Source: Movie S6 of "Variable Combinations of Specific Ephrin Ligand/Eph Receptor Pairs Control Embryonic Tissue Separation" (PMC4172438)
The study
The authors ask how ephrin ligands and Eph receptors, several of which are expressed by each tissue, act at boundaries between tissues in the early Xenopus embryo, and how cadherin adhesion and Eph signalling bear on contacts between cells.

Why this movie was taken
It is one of a set of films of contacts between single mesoderm cells. Embryos were co-injected with antisense morpholinos against cadherin and against EphB4 to reduce both proteins; early gastrula mesoderm was dissociated and the cells plated on fibronectin-coated glass. The set also includes control and cadherin morpholino-only cells. Single greyscale panel; the signal outlines cells, consistent with the membrane-targeted fluorescent protein used in the study (GFP or Cherry; which one is not stated here). Spinning disc confocal, 40x objective, two to three z planes merged. The methods give one image every 2 to 5 min; the exact interval and scale for this movie are not given. Any arrowheads were added by the authors.

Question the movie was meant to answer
How do contacts between mesoderm cells behave over time when both cadherin and EphB4 are reduced?

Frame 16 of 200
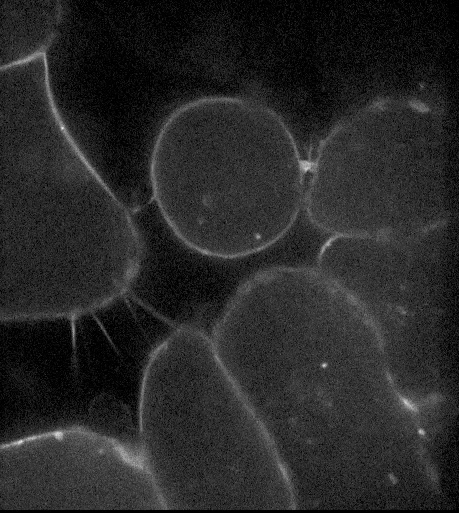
These are early gastrula mesoderm cells, taken from the embryo and allowed to crawl and meet on fibronectin, which they grip through integrins. Whether two cells stay joined normally depends on opposing activities at their contact: cadherins bind across the gap and let cortical tension relax there, while ephrin–Eph signalling, in many cells through Rho and actomyosin, raises tension and pulls membranes apart. Mesoderm cells carry both ephrins and Ephs, so some repulsion is possible even between cells of the same type. Here morpholinos reduce cadherin and EphB4 together, which asks whether weakly adhesive cells can keep contacts once part of the repulsive signal is also lowered.

At this moment the cells hold several kinds of contact. The elongated cells lie flank to flank along an extended, continuous membrane border, so reduced cadherin has not stopped close apposition. The rounded central cell, probably poorly spread, meets one neighbour mainly at a small membrane-rich patch and another only through a thin tether. The large cell beside it extends several fine processes across a gap, one reaching the tip of an elongated cell; these could be exploring filopodia or retraction fibres left by an earlier separation, and a single frame cannot distinguish them. A faint, rounded protrusion, probably a thin lamellipodium, enters the same gap.

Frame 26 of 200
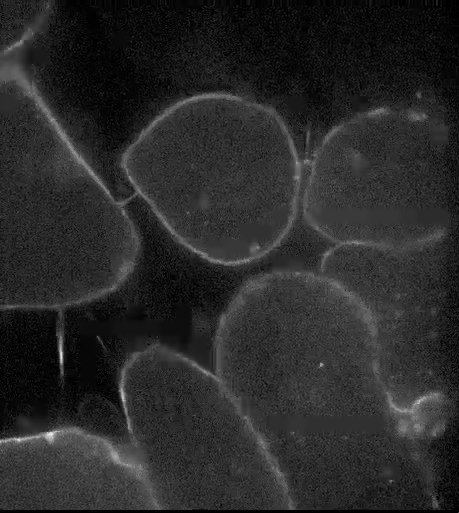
The cells are remodelling their contacts unevenly, giving up some while keeping others. The narrower elongated cell has pulled its tip back from the large cell, and the fine process that bridged them is gone. Its flank has also peeled from its elongated partner at the leading end, opening a notch while the rest of the border holds. Contraction of its own cortex or loss of grip at the tip could each do this; the frames do not show whether residual Eph signalling contributes.

The rounded cell has become pear-shaped, pointing toward the large cell, and its tether persists. Because the tether joins just beside the point, active protrusion is as plausible as pulling. On its other side, the membrane-rich patch has thinned to a few fine links, yet the two cells stay close. The large cell's remaining processes hold nearly steady rather than sweeping, which slightly favours anchored retraction fibres. Beside the wider elongated cell, a cluster of rounded, bleb-like protrusions has appeared.

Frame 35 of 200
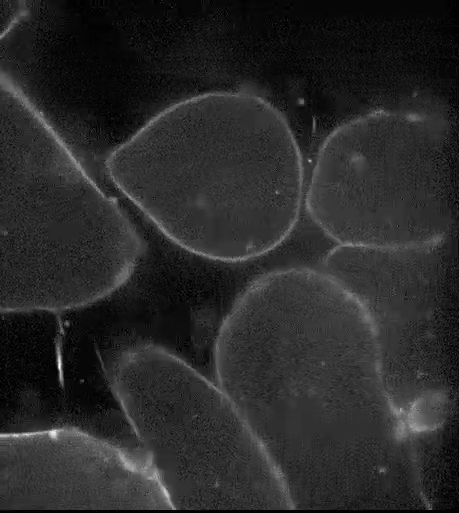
The rounded cell is exchanging one partner for another. It lengthens toward the large cell, narrowing the gap there to a sliver, and the tether collapses to a small bump on the large cell's membrane. Its far side stays almost in place while the fine links to its other neighbour dwindle to a dot, so the cell is stretching more than translating. The advancing point lies away from the tether and has a faint haze ahead of it, favouring integrin-based protrusion over simple pulling by the tether. No broad, shared border has formed yet, so approach is not proof of adhesion. The shift appears as a single step, so its speed cannot be read.

The elongated cells keep their border and the notch does not visibly spread. The narrower one's leading membrane does not regain ground and still slips back slightly beside the notch, but its free shoulder broadens into a hazy protrusion, so it is spreading sideways rather than simply withdrawing. The large cell's main process stays fixed, further supporting an anchored retraction fibre. The bleb cluster persists, now as a bright-rimmed rounded lobe on a denser base.

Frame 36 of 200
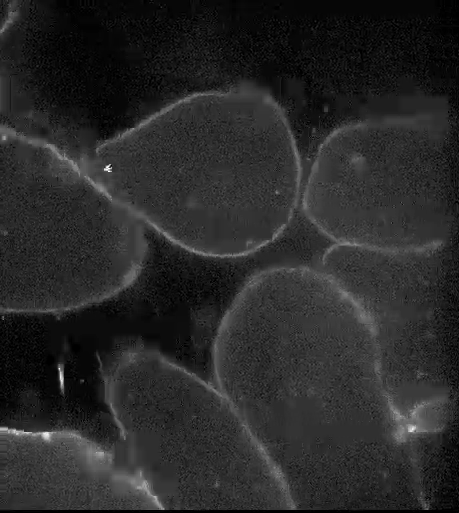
The rounded cell and the large cell have now formed a contact. The blunt point has widened, and where a sliver of gap ran between them, a single membrane line follows the large cell's flank. Above it, a faint haze bridges the remaining corner, perhaps a thin lamellipodium spreading over or under the neighbour. The authors' arrowhead marks this site. Cells with reduced cadherin and EphB4 can therefore still start a contact; residual cadherin may hold it, but close apposition is not yet proof of stable adhesion.

The large cell changes shape too: its flank beyond the contact draws inward while its blunt end stays put, probably through cortical contraction or loss of substrate grip there. Its main process has lost the visible stretch next to the cell body, while the outer segment remains in place, strengthening the case for a retraction fibre stuck to fibronectin; it may have broken or just left the focal planes.

The elongated pair keep their border, and the rounded cell stays close to its other neighbour.

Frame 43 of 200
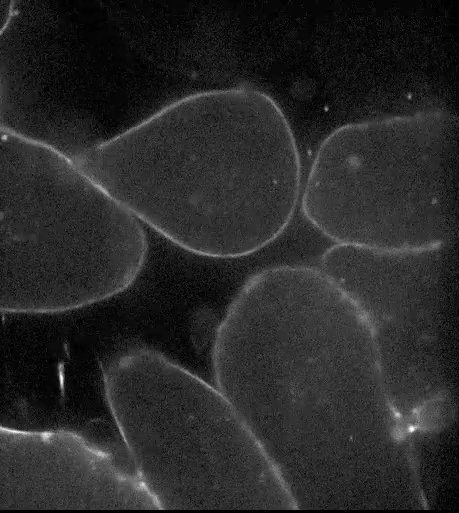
The new contact between the rounded cell and the large cell has neither widened nor separated: its ends and both cell outlines stay where they were. This cannot count as evidence of stability, because the movie is still showing the same image, first with the authors' arrowhead and now without it, and the sharper membranes reflect clearer rendering rather than new membrane recruitment.

The clearer view does define the contact better. The two cells meet along a nearly straight line with no resolvable gap, brightest in its middle as expected where two labelled membranes lie together, and part at a sharp angle at the lower end. Haze still fills the upper corner, consistent with a thin lamellipodium there. Close apposition is therefore possible with both proteins reduced, but residual cadherin and crawling pressure remain alternative explanations.

The bleb is also clearer: several bright membrane points sit at the base of a faint rounded protrusion.

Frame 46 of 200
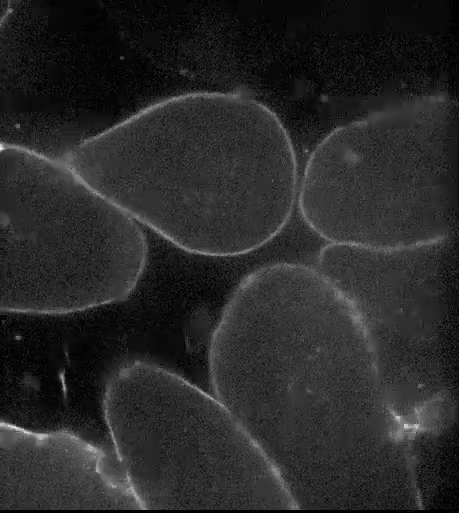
The contact between the rounded cell and the large cell is now lengthening, so it outlasted the hold and did not repel on first touch. The rounded cell pushes its upper corner along the large cell's flank, carrying the haze ahead of it, while the lower end of the contact barely moves. This one-sided growth suggests a protrusion crawling on fibronectin or the neighbour's surface, rather than adhesion zipping open both ends. The contact's signal is more even, its bright middle less distinct. Beyond it, the large cell's flank again draws inward without peeling the contact apart; the two cells are probably coupled, at least weakly, though one step is a short test.

The rounded cell's rear shifts slightly forward and its other neighbour keeps pace, now almost touching, so that association was not abandoned.

The narrower elongated cell withdraws its tip again but keeps its partner's border. Where its other flank meets the lower cell, a rounded, bleb-like pocket has appeared.

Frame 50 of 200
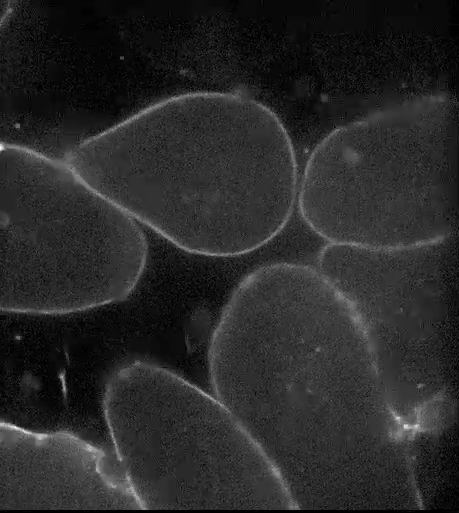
None of the cells visibly advanced, retracted or changed partners over this interval. The rounded cell keeps the same extended border with the large cell, including the haze at its upper corner, and the narrow gap to its other neighbour neither closes nor widens. The elongated pair's border, the retraction-fibre remnant and the bleb-like pocket are also unchanged.

Even the small bright spots inside the cells, probably vesicles or yolk-associated membrane, stay in place. In living cells imaged minutes apart such spots would be expected to shift, so the movie is most likely repeating one time point. The stillness is therefore not evidence that contacts are stable when cadherin and EphB4 are both reduced, nor that protrusion has stalled. Whether the lengthened contact holds or peels apart remains open until the cells next move.

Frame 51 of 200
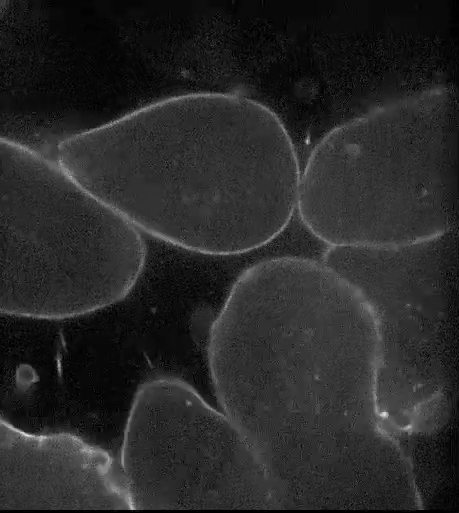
With movement resumed, the two mesoderm cells keep and slightly extend their contact. The rounded cell's upper corner moves farther along the large cell's flank while the lower end holds, so this one-sided growth now spans two steps. At its rear, the rounded cell closes the last narrow gap to its other neighbour, and their membranes meet without a resolvable space. Gaining one contact did not cost it the other, although touching does not establish adhesion.

The narrower elongated cell behaves oppositely. Its tip shrinks back and narrows, and its free flank pulls off the lower cell, leaving that cell a curled edge where the bleb-like pocket was. Its partner's border survives but looks fainter and more diffuse farther back, perhaps because the membranes now tilt. Cortical contraction or lost fibronectin grip could explain this; residual Eph repulsion remains possible. The large cell's fibre remnant has shifted slightly toward it, so its anchorage is less fixed than I suggested.

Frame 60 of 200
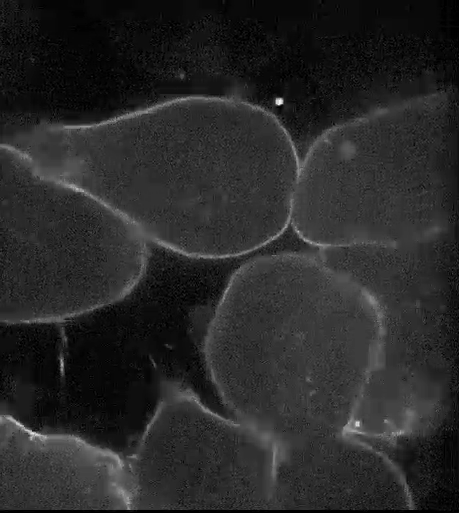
The rounded mesoderm cell is strengthening its contacts on both sides at once. Its sharp leading corner has opened into a hazy fan over the large cell's flank, consistent with a lamellipodium crawling farther along it. At the rear, what was nearly a point touch with its other neighbour is now a short shared border. Cells with reduced cadherin and EphB4 can therefore enlarge contacts; residual adhesion, weak repulsion or crowding could explain this.

The wider elongated cell rounds up and develops a waist, drawn in on both flanks, with the hazy protrusion beside it filling one indentation. This could be local cortical contraction, squeezing by neighbours or an early cleavage furrow; no membrane crosses the waist yet. Its narrower partner keeps their border, although reshaped, grows a pointed, hazy tip and again comes close to the lower cell, so that peeling was not lasting.

The large cell's edge now nearly meets its fibre again, so the earlier break may have been a loss from focus.

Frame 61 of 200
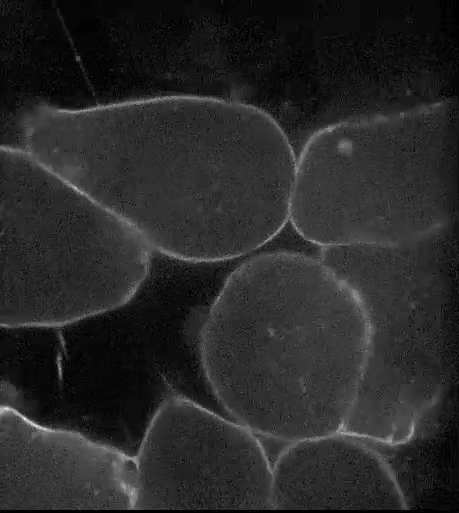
The wider elongated mesoderm cell has most likely divided. A membrane now spans the waist that was open one step earlier, and the two lobes curve away from each other toward the narrower partner, leaving a small wedge between the three cells. This favours an actomyosin cleavage furrow over squeezing by neighbours, although no nuclei are labelled and overlapping cells in merged planes remain possible. The rounding and some of the border changes I discussed as contact behaviour may therefore reflect mitosis. The narrower partner still borders both lobes; its tip has become blunter and lost its haze, while its free flank now meets the lower cell around a small pocket.

Separately, the rounded cell's hazy fan becomes a blunt, better-defined edge farther along the large cell's flank, and their border straightens and lengthens. It keeps its rear contact and almost touches the upper lobe below. Reduced cadherin and EphB4 still permit contact growth, but crowding remains a possible contributor.

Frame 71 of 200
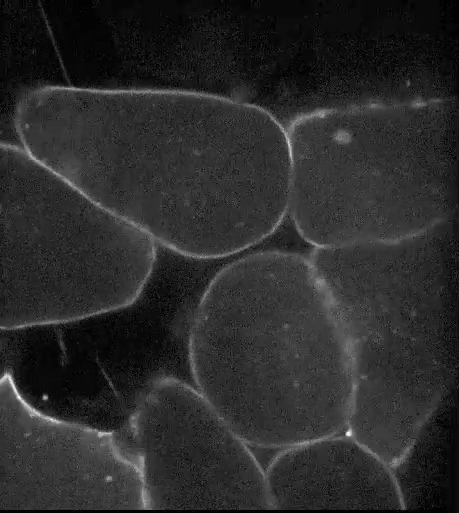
The rounded mesoderm cell again broadens its contacts. Its hazy leading end becomes a smooth, sharply outlined blunt edge as its border with the large cell straightens, and its rear flattens against the other neighbour into a clearly longer shared border. Weak residual adhesion without much repulsion could explain this, but spreading cells may also be pressing on one another.

Beside the presumed daughters, the hazy mass I called a bleb-like protrusion now looks like part of a separate cell: it borders the upper daughter along its flank, and its curled edge settles into a pointed front along the lower daughter. The daughters stay joined.

The narrower cell pushes its blunted tip forward while its upper flank separates from the lower cell, leaving irregular membrane in the gap; they still touch deeper down. The lower cell's free edge becomes concave, consistent with cortical tension between anchored points. Some contacts therefore still open. The large cell's fibre loses its outer segment, by detachment or loss of focus.

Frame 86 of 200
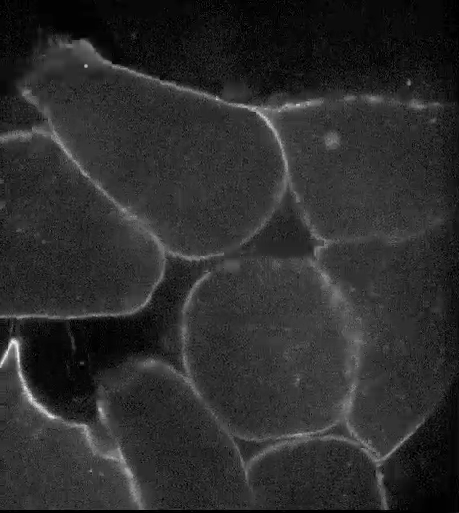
The rounded mesoderm cell has become motile at its front again while keeping its two main partners. Its smooth blunt end breaks into a small spiky protrusion, then widens into a ragged, hazy fan over open glass, probably actin-driven ruffling gripping fibronectin; the long fibre beside it disappears. Its border with the large cell holds almost its full length, and the rear neighbour advances with it, closing the notch at their outer corner as the space below widens. Contact partly re-positions rather than rupturing, so these borders probably bear some load and are not held by crowding alone. Its underside meets the upper daughter at a small point for two steps, then a narrow gap reopens between them as the cell moves on, so a slight touch is not enough to join them.

The narrower cell broadens and pushes toward the lower cell, whose adjoining edge shifts back; the pocket between them narrows. The lower cell's peak sharpens beneath fine strands reaching the large cell, suggesting a tethered membrane under tension. The presumed daughters stay paired.

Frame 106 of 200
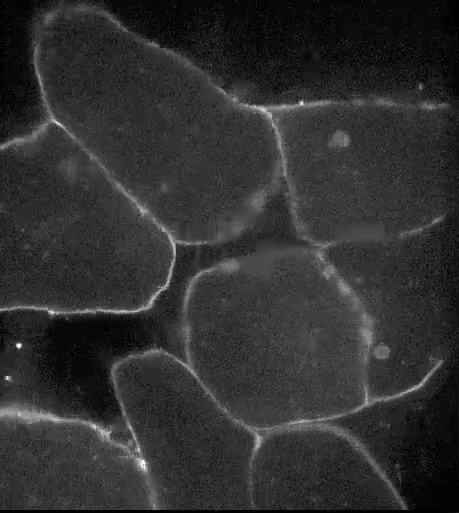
The lower mesoderm cell joins the large cell and then loses it. Its sharp peak rises along the strands, meets the large cell's underside as a narrow, forked stalk with bright walls at one time point only, then recoils to a low edge by the next, leaving bright specks that may be torn membrane. The recoil supports my earlier inference of tension. Cortical contraction probably overcame a small attachment, but residual Eph repulsion cannot be excluded, so contacts here can still break completely.

Elsewhere, broader borders persist. The rounded cell advances, its ragged fan becoming a smooth front again, while its borders with the large cell and rear neighbour hold; the gap beneath it widens, so its brief touch with the upper daughter is not renewed. The pointed cell withdraws its front from the lower daughter yet stays on the upper one. The daughters tighten their shared border, closing the wedge beside the narrower cell, whose hazy tip also becomes sharply outlined, suggesting its protrusion has paused.

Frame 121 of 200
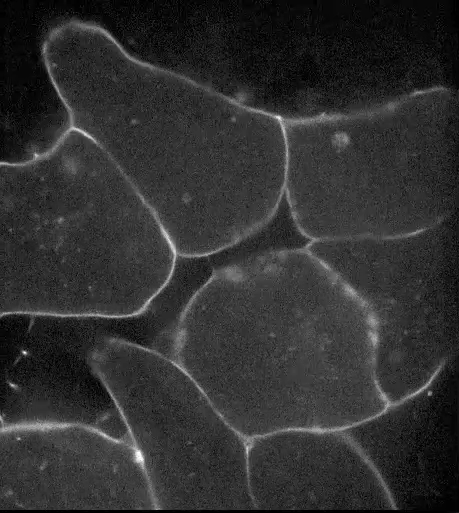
The rounded cell gives up a little ground at its front but keeps both main contacts. Its leading lobe narrows as the outer flank becomes concave, and in the last step the large cell draws in with it, moving the leading end of their border back without opening it. Cortical contraction or lost fibronectin grip could cause this; the shared recoil suggests mechanical coupling. Its rear border stays closed, while the gap beneath it persists.

The narrower cell resumes protrusion stepwise: its sharp tip becomes pointed and hazy and pushes into open space while its border with the upper daughter holds, so its pause was temporary. The upper daughter also shows a faint, hazy protrusion beside it. The lower cell's ragged edge smooths as it recovers from recoil, yet a bright attachment to the narrower cell remains. The specks left behind now carry fine lines, supporting membrane remnants or retraction fibres stuck to fibronectin.

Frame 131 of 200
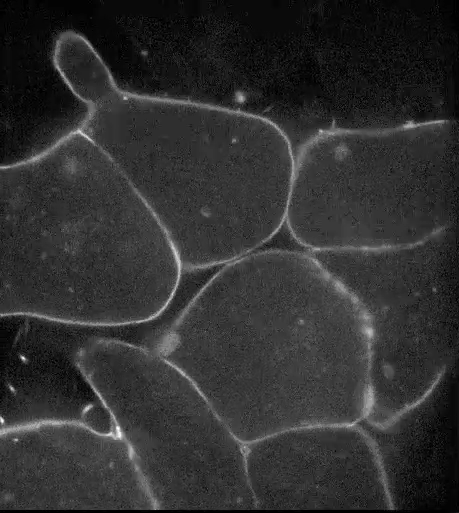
The rounded cell is probably contracting its cortex, loosening one partner while closing on another. Its body rounds up and its front is pinched at an open neck into a small finger-like lobe, whose ragged edge becomes smooth by the last step. This resembles a constricted, bleb-like protrusion; the lobe seems too small for a daughter, though early mitotic rounding cannot be excluded. Its border with the large cell holds nearly full length despite this. At the rear, both partners' outer corners round away from each other, opening a hazy notch, while the inner end of their border extends. That contact peels and re-forms rather than rupturing, but is now shorter.

The upper daughter's blebby top smooths and reaches the rounded cell's underside, closing much of the gap. The pointed cell regains the daughters' junction. The lower cell raises a looped protrusion beside the narrower cell as their attachment shifts forward, so contact formation continues despite reduced cadherin and EphB4.

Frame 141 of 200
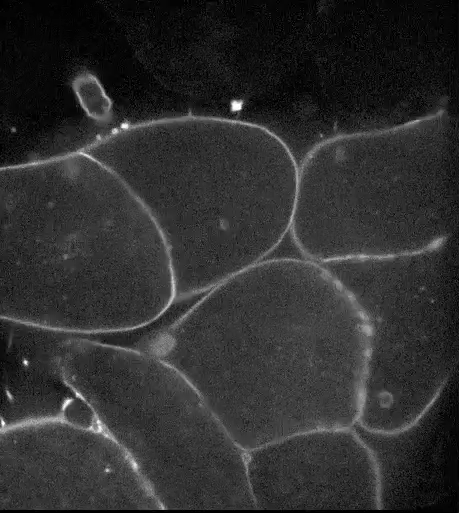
The rounded mesoderm cell appears to shed its finger-like lobe: in one step the lobe becomes a closed ring of membrane and the cell's edge seals beneath it, leaving bright specks where the neck was. This is probably cortical constriction finishing off a bleb-like protrusion. The fragment then shrinks and wrinkles, unlike a viable daughter, so early mitosis is now a less likely reading; a thin link outside the focal planes could still remain.

Its main contacts survive. The border with the large cell stays closed while bowing further into the rounded cell, suggesting higher pressure in the large cell. The rear border holds, and the underside seals along more of the upper daughter, shrinking the gaps.

The narrower cell's tip turns ragged and pushes forward again. On its flank, the lower cell's loop shifts forward and encloses a rounded pocket, with bright membrane joining the two cells. With cadherin and EphB4 reduced, the broad contacts thus tolerate strong local contraction.

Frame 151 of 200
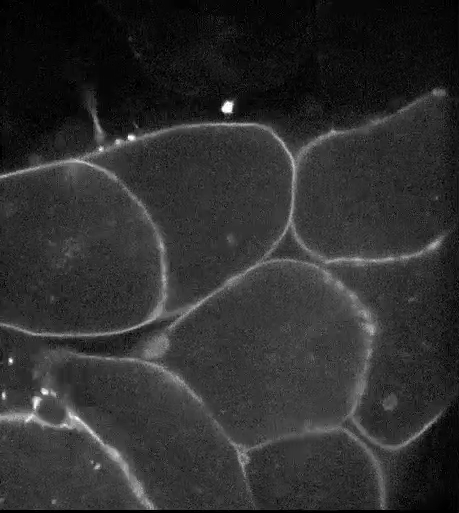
The rounded cell's lobe is shrinking or leaving the focal planes: the ring of membrane gets smaller, then only a tapering, hazy strand shows, rooted on the cell's edge beside the bright specks. The strand suggests that the lobe may have stayed tethered, so my report of shedding was too firm. The cell could be withdrawing the lobe, or a small tethered fragment could have tilted out of view; torn membrane stuck to fibronectin could look the same.

Meanwhile the rounded cell seals its underside along more of the upper daughter, where two separate membranes become one line and the gap shrinks to a small wedge beside the large cell. Its lower corner extends along the large cell, so that border moves without opening. Its rear border also holds, which favours at least weak adhesion, though crowding could contribute.

The narrower cell's hazy tip keeps advancing and comes close to the large cell's underside. Its pocket with the lower cell shifts forward in step, while the beaded membranes behind it become a more continuous border, so contact is consolidating behind the moving front despite reduced cadherin and EphB4.

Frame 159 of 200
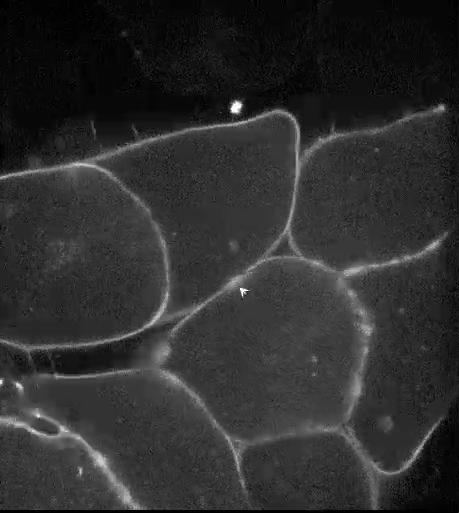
The rounded cell is now consolidating its contacts while extending a new corner. Its rear outer corner has pushed out into a blunt peak and the border with its rear neighbour stays closed, so the cell spreads without giving up that partner. Its border with the large cell also holds. The authors' arrowhead now marks its underside, where it and the upper daughter share one continuous line. The wedge between these two and the rear neighbour shrinks, and the rear neighbour extends along the upper daughter. Reduced cadherin and EphB4 thus still allow contacts to grow, through residual adhesion, crowding or both.

Only a fine line remains where the lobe's strand stood and the specks disappear, consistent with resorption, detachment or loss from focus.

The pointed cell advances along the lower daughter, narrowing their notch. The pocket between the narrower and lower cells flattens into a slit, either because it is sealing or because the cells are being drawn taut. Fine threads span the widened gap to the large cell, whose membrane is drawn to a small point at one thread. The narrower cell's hazy tip lay close to it before, so these could be retraction fibres from a brief touch, under slight tension.

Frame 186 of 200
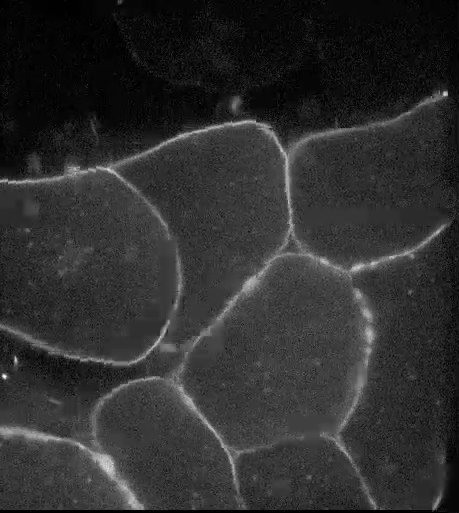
The narrower cell reverses from advancing to retracting. The arrowheaded still was shown out of turn: the next image is earlier, and in it the narrower cell's hazy tip reaches the large cell's underside. That touch is lost one step later, when the still's image returns, leaving the fine threads as likely retraction fibres. The tip then withdraws toward the daughters, leaving bright specks and a short streak that may be membrane stuck to fibronectin. The slit beside the lower cell lengthens, then opens from its front into a notch, and the tip rounds into a blunt end. The peeling slows at a bright patch where the two cells remain joined. Cortical contraction or lost substrate grip could drive this; residual Eph repulsion is possible.

The same earlier image shows the rounded cell's lobe as a small closed ring, gone at the next step, so it had shrunk but not yet collapsed; whether it was resorbed or drifted off is unknown.

The broader contacts hold and shift together. The large cell bulges into the rounded cell, which draws in its outer corner and pushes its lower end between the large cell and the upper daughter, lengthening its border with that daughter. The wedge at the rear neighbour nearly closes, and the pointed cell seals farther along the lower daughter. With cadherin and EphB4 reduced, contact loss is thus local, though crowding may help hold the group together.

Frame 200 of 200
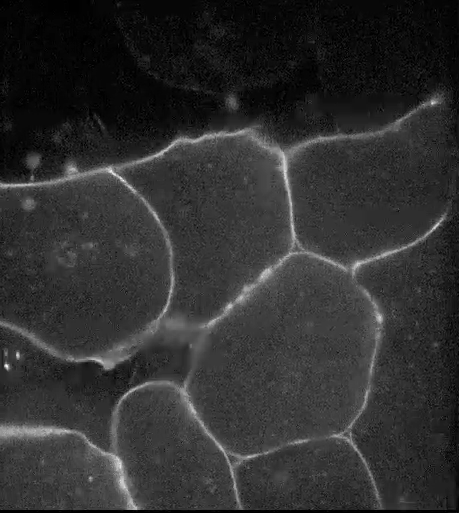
The rounded cell gives back the ground it had just gained with its lower end, reopening a space between the large cell, the upper daughter and the narrower cell. It withdraws in two steps: first the large cell's underside crumples into a knob, with hazy membrane still bridging to the upper daughter; then the bridge moves back, exposing part of that daughter's flank, and the knob shrinks to a small peak. Contraction or lost fibronectin grip probably drives this, with the knob perhaps a tugged or ruffling membrane; residual Eph repulsion remains possible. The lengthening I noted earlier was therefore temporary.

Its main borders with the large cell, rear neighbour and upper daughter hold, even as its outer edge turns ragged and hazy, suggesting renewed ruffling. The narrower cell's blunt tip keeps retracting, peeling from the lower cell into the bright patch, which shrinks. The daughters and pointed cell stay joined.

With cadherin and EphB4 reduced, these cells lose contact mainly at moving margins while broad borders persist, through residual adhesion, weakened repulsion or crowding; without the control films, this movie cannot separate these.

